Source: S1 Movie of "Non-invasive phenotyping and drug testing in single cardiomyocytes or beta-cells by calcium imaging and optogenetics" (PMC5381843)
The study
The authors put a light-gated channel and a red calcium indicator into one adenovirus, so that excitable cells can be stimulated and imaged with light, without electrodes. They test it in primary heart muscle cells, human stem cell derived heart cells and an insulin-secreting cell line.

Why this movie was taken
It belongs to the first development of the method, in isolated adult guinea pig left ventricular heart muscle cells, infected about 48 h earlier. The cell carries ChETA-TC, a channel opened by blue light to depolarise the membrane, and R-GECO, whose red fluorescence is brighter when calcium rises. 405 nm laser pulses are given at 1 Hz while R-GECO is recorded continuously. One panel shows one cell. The colours are pseudo-colour applied to a single grey-scale R-GECO image, not separate markers; no colour scale is given. The printed clock is in seconds, from 0.000 to 8.765. No scale bar is shown, and the pulses and the stimulated region are not marked.

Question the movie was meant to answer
How does the calcium signal in a single adult heart muscle cell behave over time and across the cell during repeated light pulses?

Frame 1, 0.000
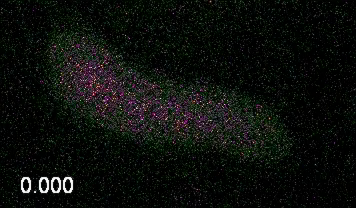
This is a single adult guinea pig ventricular myocyte, an elongated cell built to turn each electrical beat into a calcium rise and a contraction. Normally, depolarisation opens L-type calcium channels in the surface membrane and the T-tubules that carry it inward. The entering calcium opens ryanodine receptors on the sarcoplasmic reticulum, which release much more, and this activates the myofilaments. SERCA then pumps calcium back into the store and the sodium-calcium exchanger expels the rest, so the cell relaxes.

Adult ventricular cells normally hold a stable resting potential and wait for a trigger. Here the trigger should be ChETA-TC: each 405 nm pulse should pass inward current and, if it reaches threshold, fire an action potential. R-GECO reports the calcium that follows, so the experiment tests whether each pulse yields a release and whether it spreads through the whole cell.

At the start R-GECO is dim and grainy throughout the cell, consistent with low, diastolic calcium, although one frame without a scale cannot prove rest. The signal is somewhat stronger along the cell's middle axis and toward one end. Greater cell thickness or more indicator there probably explains this as well as locally higher calcium would. No wave or discrete release site stands out from the noise.

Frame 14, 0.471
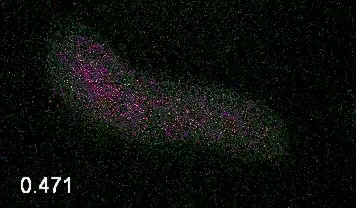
The myocyte stays in diastole for this first half second. R-GECO remains dim from end to end, its fluctuations no larger than the noise, and the cell ends hold their positions, so neither a calcium transient nor a contraction is visible. A whole-cell release should raise R-GECO for hundreds of milliseconds and would be hard to miss. At 1 Hz this window covers only about half a stimulus cycle, so probably no effective light pulse has fallen in it yet; the silence does not show that ChETA-TC failed.

The quiet also suggests that the sarcoplasmic reticulum is not leaking enough to start spontaneous waves, at least over this short time, although small sparks would be lost in the noise. Inward-rectifier potassium current probably holds the membrane near rest, keeping L-type channels closed. The stronger signal along the axis and toward one end persists, favouring thickness or indicator distribution over a local release.

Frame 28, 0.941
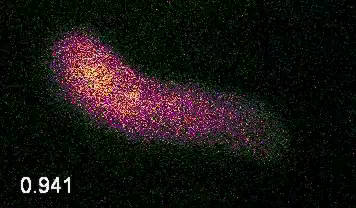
The myocyte has just fired its first calcium transient, and the event is probably electrical. R-GECO stays diastolic through 0.765, then is strongly raised along most of the cell by 0.824. A regenerative calcium wave, typically about 100 µm/s, would cover only a few micrometres in that time. An action potential instead opens L-type channels almost simultaneously along the T-tubules, synchronising ryanodine-receptor release. ChETA-TC is the likely trigger, but the pulse is unmarked.

By 0.941 the signal has dimmed slightly, suggesting that SERCA and sodium-calcium exchange are already outpacing release. The rise is strongest at the end that was brighter at rest and weak at the opposite tip, with no front moving toward it. Thickness, focus or indicator amount could explain this, as could weaker release there.

The cell does not clearly shorten. Because 405 nm light can directly photoactivate R-GECO, part of the jump may not be calcium; the later decay and repeats will help.

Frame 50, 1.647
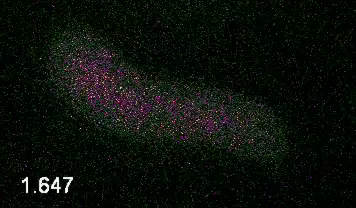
The myocyte is clearing the calcium from its first transient and returning to diastole. R-GECO falls most steeply between 0.941 and about 1.2, then more slowly, and by 1.647 it is back at its starting level. Fast then slow is what calcium-dependent removal predicts: SERCA does most of the work by refilling the sarcoplasmic reticulum, sodium-calcium exchange exports the rest, and both slow as calcium drops. Calcium unbinding from R-GECO, with a half-time near 0.1 s in purified protein (PMC3586699), may also stretch the decline.

The signal dims along the whole cell together, with no receding front or secondary release, so pumps and exchangers are probably working throughout its length. The end that was brightest at the peak keeps a slight excess, as it did before the beat, which fits thickness or indicator amount.

Near-complete recovery before the next pulse is due leaves little sign of diastolic overload at this rate. It also argues against photoactivation as the main signal: photoactivated R-GECO decays with a time constant of about 0.6-1 s in purified protein (PMC3586699), which should leave a fifth or more of the jump by now, whereas none is detectable. A small contribution remains possible. No relengthening is visible, so any contraction was small.

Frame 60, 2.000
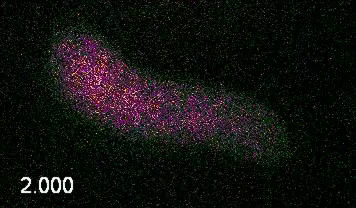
The myocyte has fired a second transient and is already clearing it, so its sarcoplasmic reticulum was probably refilled enough to release again. R-GECO jumps between 1.647 and 1.706, stays near its peak at 1.765, then falls through 1.941 and is still above diastole at 2.000. Removal by SERCA and sodium-calcium exchange probably dominates from about 1.8.

The rise again appears along most of the cell within one clock step, with no travelling front, favouring another action potential over a wave. The pattern repeats too, with one end strongest and the opposite tip weak. That points to a fixed property, such as thickness, indicator amount or local coupling, rather than a random release site.

The two upstrokes are about 0.88 s apart, sooner than my last note expected at 1 Hz. The printed clock may not be exact, or the beat may not be locked to the pulses; more intervals are needed. A similar repeat does not rule out R-GECO photoactivation, and no clear shortening accompanies it.

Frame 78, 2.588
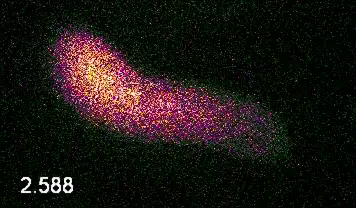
The myocyte has completed its second calcium cycle and begun a third, so its store can apparently refill and release again at this rate. R-GECO falls quickly until about 2.18, then fades slowly and noisily along the whole cell through 2.529, as expected while SERCA and sodium-calcium exchange finish restoring diastole. No local release precedes the next beat, which argues against a spontaneous wave building up.

By 2.588 R-GECO is high again along most of the cell, one clock step after its lowest point. A typical wave would have covered only about 6 µm in that time, so action-potential-synchronised release remains the best explanation. This upstroke is compatible with another interval of about 0.88 s. Such regularity probably means ChETA-TC pacing with a slightly inaccurate clock, although a regular intrinsic rhythm is possible.

The far tip rises only weakly for the third time, supporting a fixed difference in thickness, indicator or release. The ends barely move, so strong shortening is not evident, though contraction lags calcium. Some R-GECO photoactivation remains possible.

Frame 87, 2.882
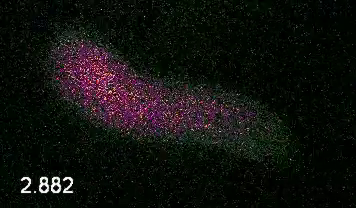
The myocyte is clearing its third transient, still partway to diastole. R-GECO is at its peak at 2.588 and 2.647, is already falling clearly by 2.706, and keeps dropping at each step through 2.882, where roughly a third of the rise remains. The guinea pig action potential outlasts this moment, with about 230 ms to half-repolarisation in fresh cells paced slowly (PMC5449569). So the turn probably marks ryanodine-receptor release shutting off, with SERCA dominating while the membrane is still depolarised. The pseudo-colour lacks a scale, so these rates are approximate.

The speed of the fall favours a genuine calcium transient: photoactivated R-GECO, with a time constant of about 0.6 s or more in purified protein (PMC3586699), should have kept well over half of its rise by now, although a mixture remains possible.

Dimming occurs together along the cell, without a retreating front. The strong end loses the most but still exceeds the middle, while the thin margins and weak far tip fade into the background first. About 0.3 s after the upstroke, the cell resembles its state at 2.000, so recovery looks reproducible. Neither end moves inward, even in this window when shortening would normally be expected.

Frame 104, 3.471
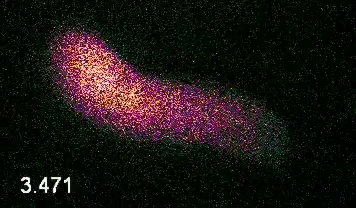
The myocyte has finished clearing its third transient, rested, and fired a fourth. R-GECO falls until about 3.12 and then stays low and flat through 3.412, with no creeping rise or local release. SERCA and sodium-calcium exchange therefore seem to restore a similar diastole each cycle, with no visible calcium build-up.

By 3.471 R-GECO is high again along most of the cell, strongest at the same end and weakest at the same far tip. The first-seen upstrokes, at 0.824, 1.706, 2.588 and 3.471, are evenly spaced by 0.88 s. Such regularity strengthens the case for one ChETA-TC-triggered action potential per pulse, probably with the printed clock running slow, though an intrinsic rhythm remains possible without pulse markers.

The return to a flat baseline within about 0.5 s of the upstroke is again too fast for photoactivated R-GECO alone, if it relaxes in the cell as slowly as it does in purified protein. The cell ends still show no clear shortening.

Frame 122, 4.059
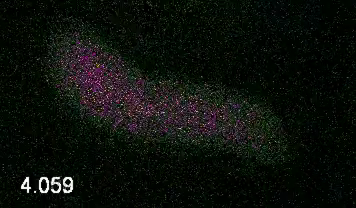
The myocyte is clearing its fourth transient and is almost back in diastole. R-GECO is at its peak through 3.529, drops most between then and 3.765, and fades slowly to a low, grainy signal by 4.059, about 0.6 s after the upstroke. The course resembles earlier beats. Over a steady cycle, SERCA must recapture about as much calcium as the store released, and sodium-calcium exchange must export about what L-type channels admitted. Similar beats and a similar return suggest that balance, though neither flux is measured.

The whole cell dims together, with no secondary release. The far tip, however, had brightened by only about a third at the peak, while the strong end had more than doubled, so it has little to lose. A thinner tip with the same calcium should show the same proportional change, so I leaned too readily on thickness: weaker release, or less responsive or out-of-focus signal there, remains open, and the unscaled pseudo-colour cannot decide. The ends still show no clear shortening or relengthening.

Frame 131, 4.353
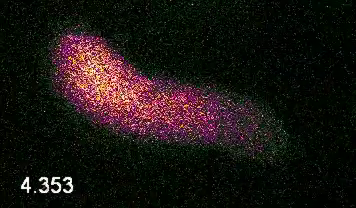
The myocyte rests fully after its fourth beat, then fires a fifth, so release and recovery are still matched. From 4.118 to 4.294 R-GECO stays low and grainy along the cell, with no ramp or local spot before the beat. By 4.353 most of the cell is bright, with no front caught crossing it, again fitting L-type entry synchronised by an action potential.

This upstroke follows the fourth by another 0.88 s. Four equal intervals, within one clock step of about 0.06 s, favour an external pacemaker, presumably ChETA-TC pulses, if the clock runs about 12% slow.

The response grades from strongest at the usual end, where displayed brightness more than doubles, to weak but present at the far tip, which brightens by about a third in the same step. An action potential should reach that tip within milliseconds, so late electrical arrival is an unlikely cause. Weaker release is possible, perhaps through T-tubule loss, since guinea pig ventricular myocytes lose a small number of T-tubules within 48 h of culture (PMC6036197). Extra R-GECO photoactivation at the bright end, if the light favoured it, could add to the gradient. Neither can be tested here.

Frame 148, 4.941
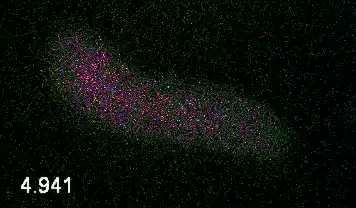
The myocyte is clearing its fifth transient and has almost regained diastole, again without sign that release is outrunning removal. R-GECO is still high at 4.471, falls most between then and 4.706, and fades slowly to a low, grainy level by 4.941. This high phase, then fast and slow decline, resembles earlier beats. Release and L-type entry probably offset SERCA and sodium-calcium exchange at first; removal then wins and slows as calcium drops.

The signal fades along the whole responsive region. Its boundary toward the weak tip shifts slightly but irregularly, so there is no convincing evidence of a late wave invading the tip.

The ends still show no clear shortening through the time when contraction should peak and relax. The indicator is an unlikely reason: in guinea pig ventricular myocytes cultured and infected in much the same way, R-GECO and adenovirus left shortening unchanged (PMC10659987). Attachment to the dish or a weakened myofilament response in this cell could suppress movement, and an undisclosed contraction blocker is possible. So calcium cycling is visible here, but its mechanical output is not.

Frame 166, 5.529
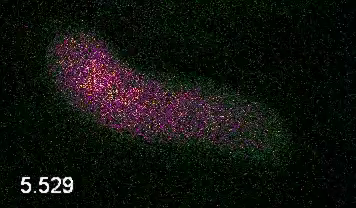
The myocyte has fired a sixth transient and is partway through clearing it, so its release machinery keeps recovering between beats. R-GECO stays diastolic through 5.118, with no local release building up, then is near its peak along most of the cell by 5.235. It remains high at 5.294 and falls clearly through 5.412 to 5.529, where removal by SERCA and sodium-calcium exchange probably dominates. The upstroke fits another 0.88 s interval.

Six beats now show no obvious strong-weak alternation or progressive fading, although the unscaled pseudo-colour could hide modest differences. This suggests that ryanodine receptors and the calcium store recover adequately at this rate. Channelrhodopsin currents often decline during repeated light, but an action potential is all-or-none: if ChETA-TC current still reaches threshold, the calcium release need not shrink with it.

The far tip again responds little as the rest brightens and fades, with no delayed invasion, and the cell ends show no clear shortening.

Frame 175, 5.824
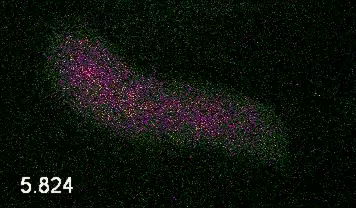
The myocyte is finishing its sixth calcium removal and is nearly back in diastole. R-GECO keeps falling from 5.529 to about 5.765, then hardly changes by 5.824, roughly 0.6 s after the upstroke, much as in earlier beats. Removal probably slows because SERCA and sodium-calcium exchange have less cytosolic calcium to work on, although slow unbinding from R-GECO could lengthen the tail. No secondary release interrupts the decline, so the store appears to hold what it has recaptured.

The cell also becomes more uniform: the usual bright end loses the most signal, and by 5.824 it exceeds the middle of the cell by only about a fifth, against about half at the peak. A fixed thickness or indicator difference should keep roughly the same ratio, so this hints at a larger local release, or more R-GECO photoactivation, at that end; noise and the unscaled pseudo-colour keep this tentative. No relengthening is evident.

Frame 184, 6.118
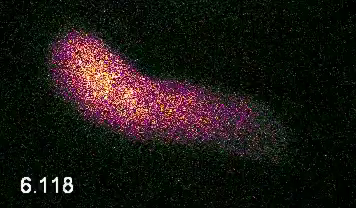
The myocyte completes its sixth recovery and fires a seventh transient, still keeping release and removal in step. R-GECO continues to dim slightly between 5.824 and 6.059, so a slow tail runs almost to the next beat. SERCA and sodium-calcium exchange probably work slowly at low calcium, though indicator unbinding could contribute.

By 6.118 most of the cell is near peak, one clock step after its dimmest moment. A typical wave would cover only about 6 µm in that time, so synchronised release again fits better. The signal was falling, not creeping up, before this upstroke, which weakens the case for an intrinsic rhythm driven by store leak and favours an abrupt trigger, presumably ChETA-TC. The sixth equal interval of 0.88 s agrees.

The gradient toward the weakly responding tip is already present at the first bright moment. It therefore probably reflects local release, indicator response or photoactivation, not calcium spreading from the strong end.

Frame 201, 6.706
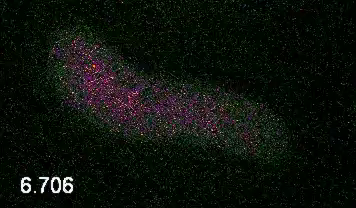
The myocyte is clearing its seventh transient and has almost regained diastole, so removal is not visibly slowing after repeated beats. R-GECO stays near its peak to 6.176, drops sharply by 6.235, keeps falling to 6.412, then fades slowly to a low, grainy level by 6.706. The short high phase fits a brief release that then shuts off, after which SERCA and sodium-calcium exchange win. If the clock does run about 12% slow, this 0.59 s recovery really took nearer 0.67 s.

The bright region seems to narrow as its margins fade, but the dim outline of the cell and both ends stay in place. The narrowing therefore reflects falling signal where less indicator is sampled, not contraction or relengthening. A few bright specks remain in the strong end late in the decline, but they do not persist or spread, so they are more likely detector noise than sparks or a developing wave.

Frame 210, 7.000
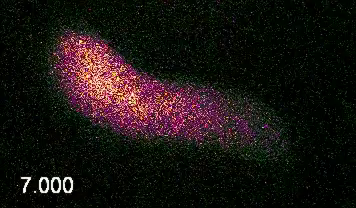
The myocyte completes its seventh recovery and fires an eighth transient, with no sign of failing release or rising diastolic calcium. R-GECO drifts slightly down along the cell from 6.706 to 6.941, so slow removal by SERCA and sodium-calcium exchange, or indicator unbinding, lasts until the next beat. By 7.000 most of the cell is bright, after a seventh interval of 0.88 s. Such a jump from a baseline that is not creeping up again suggests an external trigger, presumably ChETA-TC, opening L-type channels and synchronising ryanodine receptors.

The one-step rise cannot separate calcium from R-GECO photoactivation, since both can be fast at this sampling. One flank of the tapered half is dimmer here than at the first bright moment of earlier beats, when it brightened as much in proportion as the cell's axis beside it. So it is not a fixed weak region like the far tip; this sample may have caught the upstroke slightly earlier, or release there may have come slightly later, and noise is also possible. The ends have not clearly moved, though contraction would lag this moment.

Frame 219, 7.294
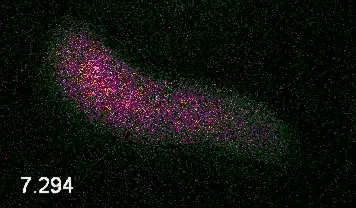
The myocyte has ended its eighth release and is clearing the calcium. R-GECO rises slightly further from 7.000 to its peak at 7.059, when the flank of the tapered half that lagged also brightens, then falls clearly by 7.118 and keeps falling through 7.294, still above diastole. The first bright moment therefore probably caught the upstroke unfinished. In guinea pig ventricle the action potential usually outlasts this early phase, so the membrane may still be depolarised when the decline starts. The turn therefore probably marks ryanodine-receptor release shutting off as the store empties, leaving SERCA dominant, with sodium-calcium exchange exporting more after repolarisation.

The high phase, about two clock steps, is like that of earlier beats; coarse sampling would hide smaller differences.

The responsive region dims together and the strong end loses its peak excess, while the far tip changes little. The ends hold their positions through about 0.3 s, when shortening would be expected, so contraction remains undetected.

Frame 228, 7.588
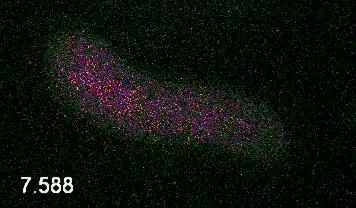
The myocyte is in the slow last part of its eighth calcium removal and is almost back in diastole. R-GECO drops most by about 7.41, then barely changes through 7.588, about 0.6 s after the upstroke, as in earlier beats. By now the membrane has probably repolarised, which favours calcium export by sodium-calcium exchange. In guinea pig ventricle this exchanger is known to take a substantial minority share of removal, while SERCA returns most calcium to the store. The flattening probably means that little free calcium remains, although slow unbinding from R-GECO would look similar.

The strong end loses most of its excess but keeps a faint bright band along its axis. Indicator amount or thickness may therefore explain the resting gradient, while the larger difference at the peak still needs stronger release or photoactivation. Bright specks there change place from moment to moment, so they do not indicate a developing wave. Neither end visibly relengthens.

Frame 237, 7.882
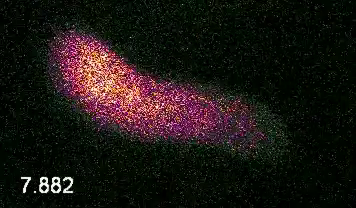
The myocyte finishes its eighth recovery and fires a ninth transient, so its calcium store still refills well enough to release after repeated pacing. R-GECO keeps dimming slightly from 7.588 to 7.824, along the strong end and the middle alike. SERCA and sodium-calcium exchange are probably still removing a little calcium, or R-GECO is slowly unbinding it, when the next trigger arrives.

By 7.882 most of the cell is bright, one clock step after its dimmest moment, and no local release precedes the jump. That again fits an action potential synchronising ryanodine receptors, though photoactivation could add to the rise.

The beats recur every 15 clock steps of about 1/17 s. If the camera really ran near 15 frames per second, this would be exactly 1 Hz, supporting one response per ChETA-TC pulse. The far tip again responds only weakly, and neither end moves clearly inward.

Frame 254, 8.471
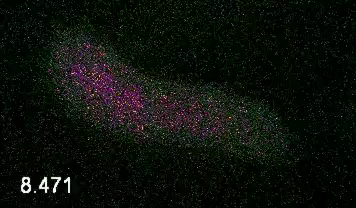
The myocyte is clearing its ninth transient and is nearly back in diastole, with removal still keeping pace after repeated beats. R-GECO stays at its peak through 7.941, has dropped sharply by 8.000, keeps falling through 8.118 and 8.235, then fades slowly through 8.471. SERCA probably does most of the fast phase as ryanodine-receptor release shuts off. Sodium-calcium exchange exports the remainder, and slow indicator unbinding may stretch the tail.

The strong end and the middle fade over the same period, with no secondary release or retreating front. A faint axial excess remains, much as after the eighth beat, while the far tip changes little and neither end moves clearly inward or back.

This repeatability fits one action potential per pulse. Photoactivated R-GECO could repeat just as faithfully, but a signal this nearly gone within 0.6 s is too brief for it alone, judging by its slow decay in purified protein (PMC3586699). The same pulses in a myocyte with R-GECO but no ChETA-TC would separate them. If the rhythm holds, the next upstroke is due near 8.765.

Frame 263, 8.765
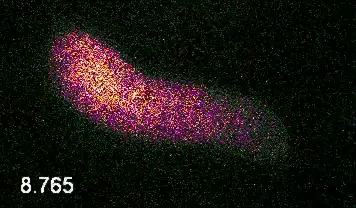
The myocyte fires a tenth transient on schedule, so over the whole recording each release is followed by enough recovery to permit another. R-GECO drifts down to about 8.647, and its slight brightening at 8.706 is no larger than the flicker. By 8.765 most of the cell is bright, with no earlier local release. Taken over all cycles, the baseline before an upstroke is low and flat or slightly falling, which excludes a large ramp but not subtle store leak.

Nine equal intervals fit one ChETA-TC-triggered action potential per pulse, with L-type entry synchronising ryanodine receptors and SERCA and sodium-calcium exchange restoring diastole. No alternation or calcium build-up appears. The peaks at the strong end have faded by about 5% since the first beats, which could be bleaching of R-GECO or slightly less release, and the unscaled pseudo-colour cannot say which.

Across the cell, the response is near-synchronous but uneven, again weak at the far tip. Unmarked pulses, some possible R-GECO photoactivation and undetected contraction leave the trigger, the true calcium amplitude and the mechanical output unproven here.

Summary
This ventricular myocyte converts a brief trigger into a whole-cell calcium release, then clears the calcium before the next one. The likely sequence is that ChETA-TC depolarises the membrane, L-type channels open, and the entering calcium triggers ryanodine receptors. SERCA and sodium-calcium exchange then restore diastole. The movie shows only R-GECO, so those steps are inferred.

R-GECO stays low until 0.765, then rises within one clock step along most of the cell by 0.824. It stays near its peak for about two clock steps (0.1 s), has halved by about 0.2 s after the upstroke, then tails off, with only a few per cent of the rise left at about 0.6 s (4.941, for example). Nine more transients follow, at 1.706, 2.588, 3.471, 4.353, 5.235, 6.118, 7.000, 7.882 and 8.765, 0.88 s apart on the clock. They are similar in size and duration, without alternation or rising diastolic signal; peaks at the strong end fade by about 5%. The last is seen only at its start. One end responds most and the opposite tip least. No shortening is detected: both ends and internal landmarks stay in place to within about 1% of the cell's length.

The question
The movie answers this partly. Over time, the signal forms ten regular, separated transients from a low baseline, clearest in the kymograph and in 2.588, 7.000 and 8.765 compared with 0.000 and 4.941. Across the cell, most of the length rises together within the sampling limit, with no travelling front, and falls with the same time course. The response is graded: displayed brightness nearly triples at the strong end, doubles in the middle and rises by about a third at the far tip.

The regular timing fits one response per light pulse. If the camera ran near 15 frames per second, the interval would be exactly 1 Hz. The clock is not dependable: the stem-cell heart movie of the same study, with the same clock step, shows beats 4.7 s apart for pulses given at 0.3 Hz. Light capture is not proven, because pulses are unmarked and no unstimulated or ChETA-free cell is shown. R-GECO photoactivation could contribute, but it is unlikely to be the main signal. In purified protein it decays with a time constant of about 0.6–1 s (PMC3586699), against about 0.2 s here. The unscaled pseudo-colour gives no calcium amplitudes.

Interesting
The far tip responds weakly at every beat, though in step with the rest. This could mean T-tubule loss and poor local release, since guinea pig ventricular myocytes lose a small number of T-tubules within 48 h of culture (PMC6036197), but focus, indicator response or uneven light are alternatives. I am confident of the pattern, not the cause. Membrane-dye imaging of T-tubules, with fast line scans and field stimulation, would test it.

The cell cycles calcium without visible shortening. R-GECO itself is an unlikely cause, because neither it nor adenoviral infection changed shortening of cultured guinea pig ventricular myocytes (PMC10659987). Weakened myofilaments in this cell, attachment or a contraction blocker could explain it. I am fairly sure that shortening is at most about 1%. Bright-field sarcomere-length recording of infected and uninfected cells in the same chamber and solution would test it.

The first transient in the recording is about as strong as later ones. Guinea pig ventricle is thought to lose store calcium during rest, so the store may already have been loaded, perhaps by earlier pacing. This is tentative, because the nonlinear pseudo-colour or some photoactivation could hide a staircase. Varying the rest before pacing and measuring store content with caffeine would test it.

